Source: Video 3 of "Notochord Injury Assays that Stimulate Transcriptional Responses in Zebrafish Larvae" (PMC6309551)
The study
The authors describe physical and chemical ways to damage the notochord, the embryonic axial rod made of inner vacuolated cells and outer sheath cells, in zebrafish larvae (3-7 days post fertilization), so that its repair can be studied.

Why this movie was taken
It demonstrates the needle-injury step. In the written protocol, a larva anaesthetised in tricaine is laid on its side on a dish coated with 1.5% agarose under a stereomicroscope, and most liquid is removed so that surface tension holds it. The tool is a tungsten wire sharpened by electrolysis (to about 0.02 mm), aimed from above at the notochord at the level of the end of the yolk sac. Larvae then go into fresh E3 medium. The view appears to be plain transmitted light, with no fluorescent marker mentioned. Exact age, genotype, frame interval and scale are not stated; many frames are duplicates, and which steps are included is unsure.

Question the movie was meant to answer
How are the larva and needle handled during the procedure, and what, if anything, visibly changes in the larva?

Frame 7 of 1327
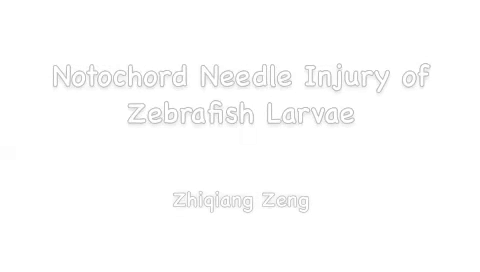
The system is the notochord of a zebrafish larva, the rod that stiffens the body axis before the vertebral column takes over. Its core cells each hold a huge fluid-filled vacuole, and a layer of sheath cells surrounds them and lays down a tough, collagen-rich extracellular sheath. Work in other zebrafish studies shows that the vacuoles press outward against this sheath, so the rod behaves like a pressurised tube: stiff against compression, yet flexible enough for the flanking muscle to bend it during swimming.

The needle tests what happens when that tube is breached. A sharpened tungsten tip coming from the side should have to cross skin and trunk muscle before it reaches the sheath; if it pierces the sheath, vacuolated cells may burst or be pushed out and local pressure may fall. Such damage could be subtle in transmitted light, where contrast comes from refraction, pigment and tissue thickness, and no label separates sheath cells from vacuolated cells. Repair probably takes far longer than a handling demonstration.

No larva is visible yet: this frame holds only the title card, so it says nothing about the animal's age, its anaesthesia or whether its notochord is intact. The uninjured baseline still has to come from later frames.

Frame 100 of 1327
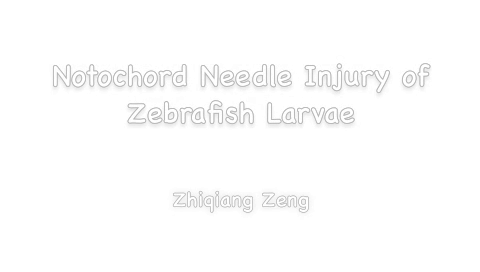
The larva has still not appeared, so the notochord's state remains unknown: the title card simply holds through this interval and is now fading, and none of that change is biological. The uninjured baseline is therefore still missing, and these frames cannot count as time before or after the injury.

When the animal does come into view, two things are worth checking before the needle reaches it. One is whether the trunk lies still, as tricaine should ensure by blocking the voltage-gated sodium channels that neurons need to fire; in other larvae a standard dose silenced touch responses this way while leaving the muscle itself excitable (PMC4121177). Any later bending could then be put down to the needle pushing on the body rather than to swimming. The other is whether the notochord runs straight and evenly clear past the end of the yolk, since a local kink or cloudy patch would mean something only against that starting shape.

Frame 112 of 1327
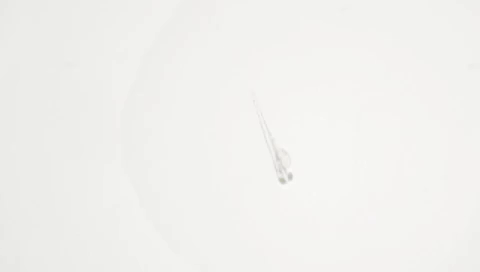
The larva now supplies the first baseline: its trunk runs straight from head to tail tip, as expected if an intact, pressurised notochord is holding the axis, although relaxed muscle and the flat agarose would also let it lie straight. No needle is in view, so this is probably the uninjured animal.

Melanin in the eyes and in pigment cells along the trunk provides most of the contrast, weakened here because the clip is still fading in. The thin lines along the trunk are therefore more likely pigment stripes or body edges than the notochord sheath, and a local kink or cloudiness could not yet be judged. A yolk still bulging below the trunk suggests the younger end of the 3-7 day range. Both eyes show, with the yolk to one side, so the body is probably rolled obliquely rather than lying fully on its side. One view cannot show whether tricaine has stopped movement.

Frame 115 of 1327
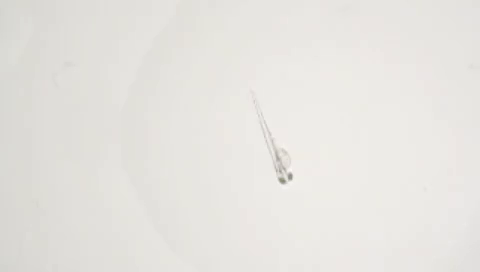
The larva holds its posture, with the head, yolk and tail tip unmoved and the trunk still straight. That fits tricaine silencing the neurons that drive swimming, but only three frames have passed, some possibly duplicates, and an unanaesthetised larva also rests between bouts.

The stronger contrast comes from the clip finishing its fade-in, not from new pigment. It does improve the baseline: the yolk has a smooth, unbroken outline, and the trunk tapers to the tail without an obvious kink or dark patch near the yolk's end, where the needle should be aimed. The notochord is therefore probably unbreached, though its sheath and vacuolated cells cannot be resolved at this magnification, so a small defect could be missed. The faint curved border around the animal may be the edge of the remaining liquid, whose surface tension would hold the body once most of it is drawn off.

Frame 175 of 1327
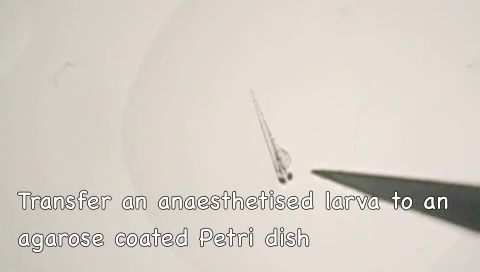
The larva stays motionless as a dark pointed tool comes down into focus and stops just short of its head. The caption calls it anaesthetised, and its stillness fits: the trunk stays straight, and neither the head nor the tail tip shifts. In unanaesthetised larvae, a looming shadow or water moving past the lateral-line hair cells can trigger an escape bend through the Mauthner cells and other reticulospinal neurons. With sodium channels blocked by tricaine, that circuit should not fire. This is only a weak test, though, because the tool has not touched the body and may not have stirred the liquid.

The notochord has still not been challenged. The tool lies beside the head rather than at the end of the yolk, and it thickens to a sizeable fraction of the body length, so it is probably forceps for positioning rather than the fine tungsten needle. The larva therefore still serves as the uninjured baseline.

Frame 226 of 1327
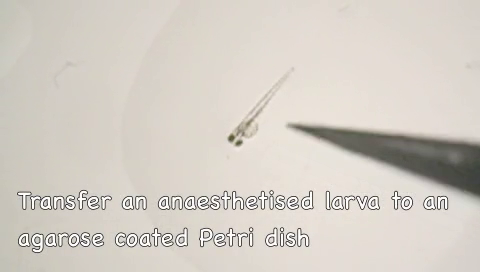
The larva is turned like a passive rod: the tool meets its head, and the body swings through about 70 degrees, tail leading toward the yolk side, with the trunk straight in each sharp view. Touch on the head normally excites trigeminal sensory neurons and can drive a C-shaped escape bend through the hindbrain. No such bend appears here, which is stronger evidence for tricaine's block than the earlier near miss. The turn comes in two pushes: the head slips away from the tip and pauses, then a second contact is followed at once by a swing fast enough to blur, which continues briefly after the tip has parted and then reverses by a little over 10 degrees. That second nudge and the liquid it stirs probably explain the blur, but a brief twitch between frames cannot be excluded.

The easy swivelling suggests that enough liquid remains for surface tension not to pin the animal. The straight trunk fits an intact notochord, though such gentle pushing hardly tests its stiffness. The tool touched only the head region and the larva still lies obliquely, so this is positioning, not notochord injury.

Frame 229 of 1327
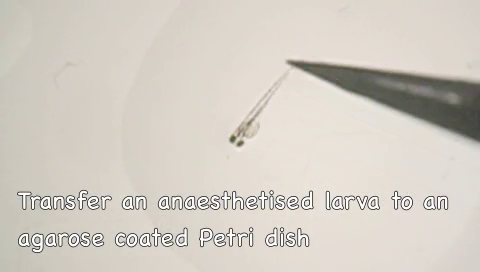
The larva stays limp and straight as the tool swings from beside the trunk to the tip of its tail, so a second sensory region is now being approached. Touch on the tail would normally excite Rohon-Beard neurons or the dorsal root ganglion neurons that gradually replace them, and through the spinal cord and hindbrain trigger a bout of swimming. Here the head and yolk barely shift and no bend runs along the body, which fits tricaine's block. Contact is uncertain, though, because the tool overlaps the tail tip and could be hovering above it. The stillness also makes stirred liquid or a nudge a little more likely than a twitch as the cause of the earlier swivel.

The notochord is probably still intact. It reaches into the tail, but the tool is far behind the end of the yolk, and the visible trunk shows no kink, so this is still positioning.

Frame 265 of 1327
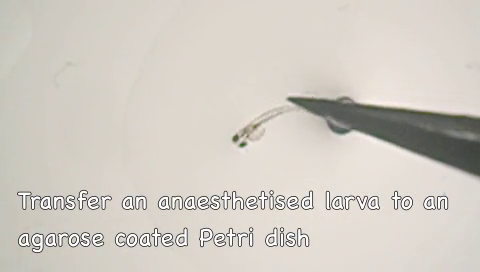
The larva's trunk bends passively: the tool first lifts clear of the tail without disturbing it, so it was probably only hovering there earlier, then dips through the liquid surface, raising a meniscus, and carries the tail toward the yolk side. The curve starts in the tail and spreads forward as the tool advances, while the head barely shifts, probably held by friction and liquid drag. An escape or swimming bend would be abrupt or alternating, and mainly left-right. This slow arc instead tracks the tool, which supports tricaine's block even under contact.

The smooth curvature suits an intact notochord, whose flexible sheath and turgid vacuolated cells should spread bending along the rod, whereas a local breach might act as a hinge. No kink shows, but the tool hides the tail end and the sheath is unresolved. The bend alone is not evidence of injury; whether the trunk straightens on release would test its elasticity, with muscle and skin contributing too.

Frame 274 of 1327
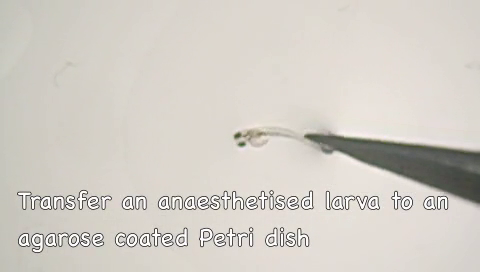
The larva now pivots about its head while staying arched: as the tool sweeps the tail further toward the yolk side, the trunk swings with it, and the head and eyes turn almost in place. Torque applied near the tail therefore reaches the front of the body instead of being lost in one floppy hinge. That is what a flexible but turgid notochord should do, though resting muscle, skin and liquid drag also shape the response.

The swing keeps pace with the tool and no opposing bend or faster jerk runs along the trunk, so it still looks passive and consistent with tricaine's block. The meniscus shrinks toward the tool's tip, suggesting that the tool is partly lifting out, but it still overlaps the tail. Release, and any elastic straightening, has not been seen. The visible trunk shows no sharp kink near the yolk's end, so this remains handling of a probably uninjured notochord.

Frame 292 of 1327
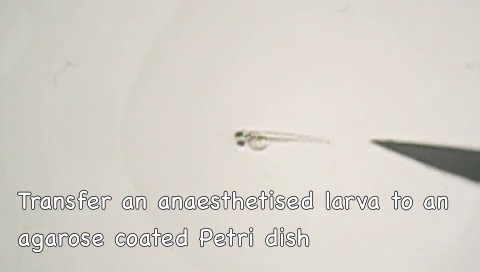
The larva springs back toward a straight posture once the tool lets go of its tail, the test of elasticity missing until now. The trunk is still gently arched as the tip slides off the tail. It then straightens over the next several frames, quickly at first and more slowly later: from the first clear gap the tail recovers about 8% of body length in some twelve frames, without overshooting, while the head stays nearly in place. A slight arch remains, so the return is not complete. A turgid notochord in its collagen-rich sheath should store bending energy and return it this way, with liquid drag damping the recoil. Resting muscle and skin probably contribute, and the withdrawing tool may have combed the tail straight or drawn liquid along. But the tail keeps easing back after a clear gap has opened, so direct pulling cannot explain all of it.

One smooth return with no alternating bends also fits tricaine's block after release. No kink or hinge is visible near the yolk's end, so the notochord was probably not breached by this handling, although small sheath damage would be invisible here.

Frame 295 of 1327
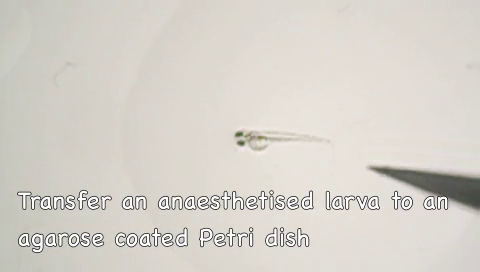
The larva is still easing back toward its resting shape: over these few frames the tail shifts by about 1% of body length further from the yolk side while the head stays put and the tool moves sideways, well clear of the body. The quick recoil has therefore passed into a slow creep, with no overshoot or rebound. That fits an elastic axis damped by liquid and soft tissue, as a turgid notochord in an intact sheath should be, with muscle and skin probably contributing.

The tail does not follow the tool's sideways sweep; it moves slightly the other way. This weakens the idea that dragged liquid is straightening it, although the tool may now be above the liquid and unable to stir it. No delayed twitch follows the handling, again consistent with tricaine. The notochord has still not been challenged near the end of the yolk, so the larva remains the probable uninjured baseline.

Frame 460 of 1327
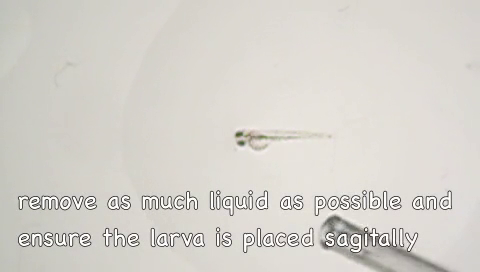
The larva stays quiet through a much longer undisturbed stretch, with no swimming bout or twitch in the sampled frames. That strengthens the case for tricaine's block, although resting larvae also pause. The tail goes on easing away from the yolk side for some seventy frames after the tool leaves, by a further 4-5% of body length, then holds still while the head stays put. This slow tail of the recoil looks like elastic return damped by liquid and soft tissue, though a small swivel in settling liquid could look the same.

The trunk is now straight, so the notochord is still probably intact. A hollow pipette has now arrived, and the caption calls for removing liquid and placing the larva sagittally, but the liquid's border has not visibly retreated. Both eyes still show, so the body remains rolled obliquely. Lying on its side would bring the notochord into profile, letting a needle from above reach it through the flank muscle.

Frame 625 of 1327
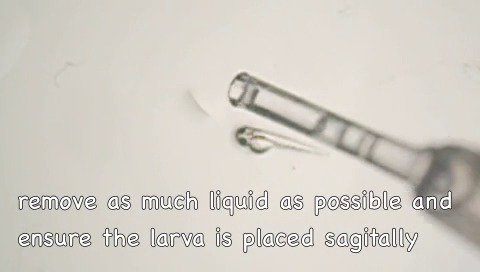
The larva goes from floating freely to being held by a thin film of liquid. Early on, while liquid is being drawn in near its tail, the tail is pulled toward the pipette within about three frames and the trunk curves; it then straightens as the whole body turns by about 24 degrees around an almost fixed head, and eases roughly half-way back. Suction flow probably carries the tail first, and the bend relaxes smoothly rather than hinging, as an intact notochord would allow. The body then holds its angle while the pipette moves around it, with no twitch, although the flow would stimulate lateral-line hair cells; that again fits tricaine's block.

Late in the interval the head, yolk and trunk edges darken abruptly. The old liquid border is gone, so the film has probably thinned and now drapes over the body, refracting light at its edges; this is not new pigment or tissue damage. The distance between the eyes does not shrink, so the larva has not visibly rolled nearer its side. No kink appears near the yolk's end, so the notochord is probably still uninjured.

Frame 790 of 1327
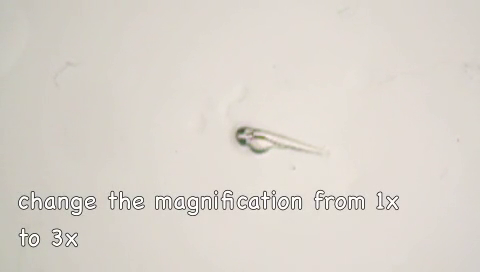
The larva now lies still in its thin film of liquid. Once the pipette has gone, its head, yolk and tail tip hold their places to the end of the interval, and no twitch or bend appears. This stillness says less about tricaine than the earlier touches did, because surface tension and contact with the agarose could also restrain a weak movement. It does provide the steady target that the needle needs, since muscle contraction during a puncture could widen the wound.

A faint liquid edge near the head shifts as the pipette leaves, then stays put, so drainage has probably finished. The two eyes still do not clearly merge into one, so the body may remain slightly rolled. The trunk is straight, with no kink near the yolk's end, and no needle has appeared: the notochord is probably still intact. The move to 3x announced by the caption has not yet enlarged the larva, so its sheath and vacuolated cells remain unresolved.

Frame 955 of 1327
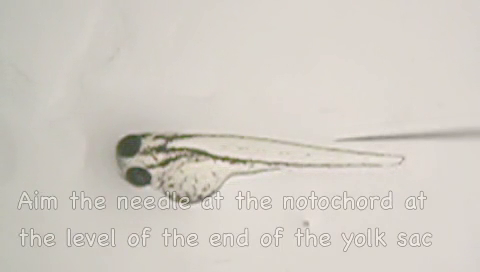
The larva still lies passive, with its notochord almost certainly intact, and enlarged about threefold it gives the best baseline so far. Its apparent turning is not a movement: a nearby speck turns with it, so the dish was repositioned. Melanin now resolves into stripes along the back and below the trunk muscle, with branched melanophores over the yolk. Faint spots in the clear band between the stripes are probably the lateral stripe, which in zebrafish follows the horizontal myoseptum beside the notochord and so roughly marks its level. No kink or cloudy patch interrupts that band, though the sheath and vacuolated cells remain unresolved.

The eyes lie well apart, about a tenth of body length as before drainage, so the larva is still oblique rather than on its side. A needle from above would therefore cross the trunk obliquely. The fine needle appears as one clip dissolves into the next, so its arrival is not continuous with the zoom; its tip lies beside the dorsal edge and well behind the yolk's tapered end. The skin is not visibly indented and the trunk does not bend, so this is aiming, not puncture.

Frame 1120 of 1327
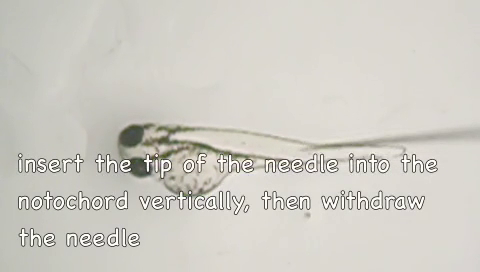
The larva's trunk gives way locally under the needle instead of swinging as a whole. The tip first hovers over the flank, then overlies the dorsal edge just behind the yolk's tapered end without bending it. The bend then arrives abruptly, within a few frames: the head is tugged tailward by about 1% of body length and slides back, while the back dents and the trunk is pushed toward the belly. The dorsal outline, almost straight there before, now kinks by about 10 degrees, roughly 70% of the way from snout to tail tip, with the tail angled toward the back. The ends otherwise stay put relative to a nearby speck, probably held by the liquid film and agarose.

The tip then lifts out of focus and apparently off the back more than once before returning, yet the kink stays. It is therefore not only the needle's load: the film may be pinning the displaced trunk, or a pierced sheath may have lost the pressure that drove the earlier recoil. The abrupt onset would suit a puncture, but slipping through the film could look similar, and neither extruded cells nor cloudiness is visible. The later caption to insert the tip does not establish penetration. No twitch follows this potentially noxious contact, which fits tricaine. Whether the kink survives once the larva floats free will be the useful comparison.

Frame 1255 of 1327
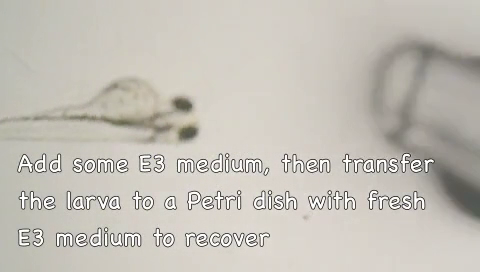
The larva keeps a kink at the needled level after the needle leaves and even once medium has freed it, the first visible change consistent with notochord injury. During withdrawal the back is drawn to a point around the shaft, the tail swings toward the belly, and the whole body is dragged tailward by about an eighth of its length relative to a fixed speck. The needle had therefore gripped tissue, though capillary adhesion could add to the drag. Dark bands beside the lifted trunk, probably a raised liquid surface, vanish once the tip is clear.

The body then lies rotated, head included, so the tail's tilt toward the belly is mostly not a bend. Its dorsal outline instead rises in a low hump and turns toward the back by about 8 degrees at the needled level; a grey patch there may be a remnant of the caption. After a cut in the clip, which hides any handling between, the kink measures about 13 degrees. It stays near 12 degrees, at the same level, while added medium frees the tail and the trunk swings by about 20 degrees. Pinning by the film therefore no longer explains it. A hinge where a pierced sheath lost vacuolar pressure probably does, though flow on the tail or damaged muscle could contribute, and no extruded cells are visible.

Flow then spins the larva round and carries its tail out of view. No swimming bend suggests recovery from tricaine.

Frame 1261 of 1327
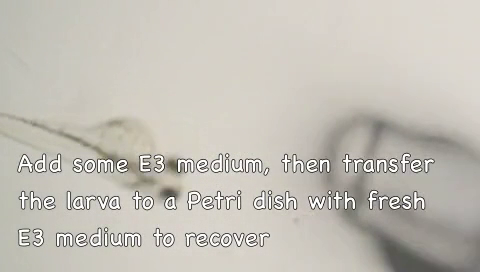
The freed larva now swivels in the added medium as one stiff piece: its head sweeps toward its dorsal side while the visible trunk behind the yolk turns through a similar angle. A nearby speck shifts only slightly, so most of this is real turning of the body. The pivot lies toward the tail, and head, yolk and anterior trunk keep nearly the same alignment, so no active bend is apparent. Flow from the pipette, which moves at the same time, is the likely cause, and tricaine probably still blocks swimming; a tail beat outside the view cannot be excluded.

The rigid swing suggests that the notochord, with muscle and skin, still supports the anterior trunk. A breach would not necessarily change that, because stiffness may be lost only near the wound, where the free larva was last seen kinked. That level is now at or beyond the cropped edge, so whether the kink lasts cannot be followed here. The larva's softer outline probably reflects motion or floating out of focus, not tissue change.

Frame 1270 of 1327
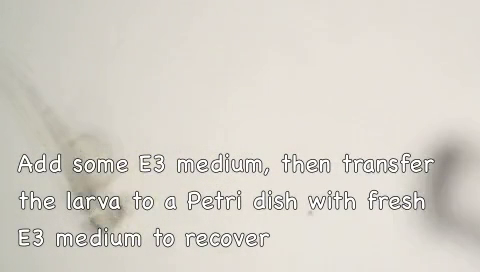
The larva keeps swivelling in the added medium, its head swinging further toward the dorsal side while the visible trunk turns with it. Where the outline is sharp, head, yolk and anterior trunk stay aligned and no alternating bend travels along the body, so flow stirred by the moving pipette still explains the turn better than swimming. Added medium would dilute any remaining tricaine, but the drug must leave the tissues before sodium channels recover; in other larvae touch responses returned about two and a half minutes after transfer from a standard dose to fresh medium (PMC8996001). There is no sign of recovery yet.

The eyes and trunk edges first sharpen, supporting the view that the earlier softness was optical, then blur and pale abruptly. A nearby speck stays comparatively distinct, so the larva has probably been lifted out of focus or is moving quickly; this is not pigment loss. A brief twitch could be hidden in that blur. The kinked level remains at or beyond the cropped edge, so its persistence cannot be followed further here.

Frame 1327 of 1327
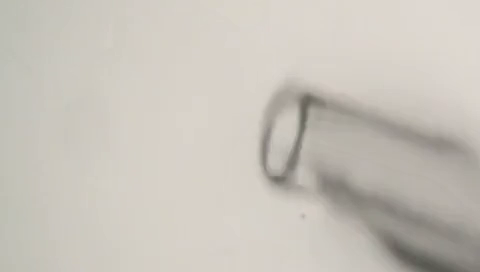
The larva is still loose in the medium when it leaves the view: its head slips past the field's edge, well apart from the pipette's mouth, just before the last frame. A nearby speck stays in place, so the animal moved rather than the dish, probably carried by liquid stirred as the pipette advances. Uptake for transfer is therefore not shown, although the caption calls for it. The dark streak along the pipette was already there while the larva lay outside, so it is probably the wall or its shadow.

Before that the larva drifts and pivots as one piece, blurring and sharpening again as it floats through the focal plane. The eyes and yolk melanophores return fully dark, confirming that the earlier paling was optical. The yolk outline is unbroken, the visible trunk is straight and no swimming bend appears, so recovery from tricaine has not been shown.

The needled level never comes clearly back into view, so the kink seen just after release remains the main visible sign of possible notochord damage. In other larvae, needling removed vacuolated cells rapidly, sheath cells expressing wt1b then gathered at the wound, and new cells filled the gap by about six days (PMC5811212), well beyond this clip.

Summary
The notochord is a pressurised rod: vacuolated cells push against a collagen-rich sheath, which in other zebrafish work gives the axis both stiffness and flexibility. No larva is visible until about frame 112. By frame 226 a tool at its head swivels it without an escape bend, consistent with tricaine silencing neurons (at standard doses it leaves larval muscle excitable, PMC4121177). At frames 241-274 the tool arches the tail. On release the trunk recoils smoothly, quickly to about frame 292 and then by slow creep to about frame 360, as an intact axis should. Liquid is drawn off by about frame 625, leaving a thin film that holds the body. A needle is in view after a cut at about frame 940. Near frame 1050 the back just behind the yolk's end abruptly kinks by about 10 degrees and stays kinked while the tip lifts. Withdrawal (about 1141-1174) drags the body tailward by about an eighth of its length. After another cut (about 1195-1204), added medium floats the larva, and the kink, now about 12 degrees, persists at the same level at frames 1216-1219, possibly because the sheath was breached. Flow then spins the larva, which leaves the view near frame 1324.

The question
The movie answers the handling part clearly and the injury part only partly. The larva is positioned with a pointed tool (frames 175-295), drained with a pipette (460-660), approached and pressed repeatedly with a fine needle (955-1174), and refloated (from about 1207). Transfer by pipette is announced but not seen. Both eyes remain visible, equally far apart before and after drainage, so it lies obliquely rather than fully on its side. The main visible change is a local kink toward the back at the needled level. It outlasts both the needle and the holding film, in a few frames while flow swings the trunk. Penetration, cell extrusion and notochord collapse are not resolved. The wound level is later cropped, so lasting deformity and repair remain unanswered.

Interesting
1. The bent trunk recoils without overshoot, quickly (frames 280-292) and then slowly (to about 360). This could reflect notochord elasticity damped by liquid and soft tissue. The two-phase recoil is fairly certain, its source is not, because muscle, skin and tool-driven flow may contribute. Recoil could be timed in free liquid before and after puncture, and in larvae with defective vacuoles or sheath.

2. The trunk recovers from the broad bend but not from the needle's local kink, even when floating (frames 1207-1219, kink 12-13 degrees while the anterior trunk turns by about 20). The wound may act as a hinge where pressure is lost. Confidence is moderate for the kink and low for its cause, since flow on the tail and muscle damage remain possible, and a cut hides what happened just before. Needle contact without piercing, followed by refloating, would be a control; a vacuolated-cell reporter or dye leakage would show a breach.

3. Melanophores over the yolk look branched despite a pale, bright surround (frame 955). Their melanosomes may still be dispersed: in other larvae from 3 days, light first disperses melanosomes and a slower, retina-driven aggregation follows (PMC3906139). Confidence is low at this resolution, and tricaine might interfere. Pigment spread could be timed at higher magnification on light and dark backgrounds, with and without tricaine.

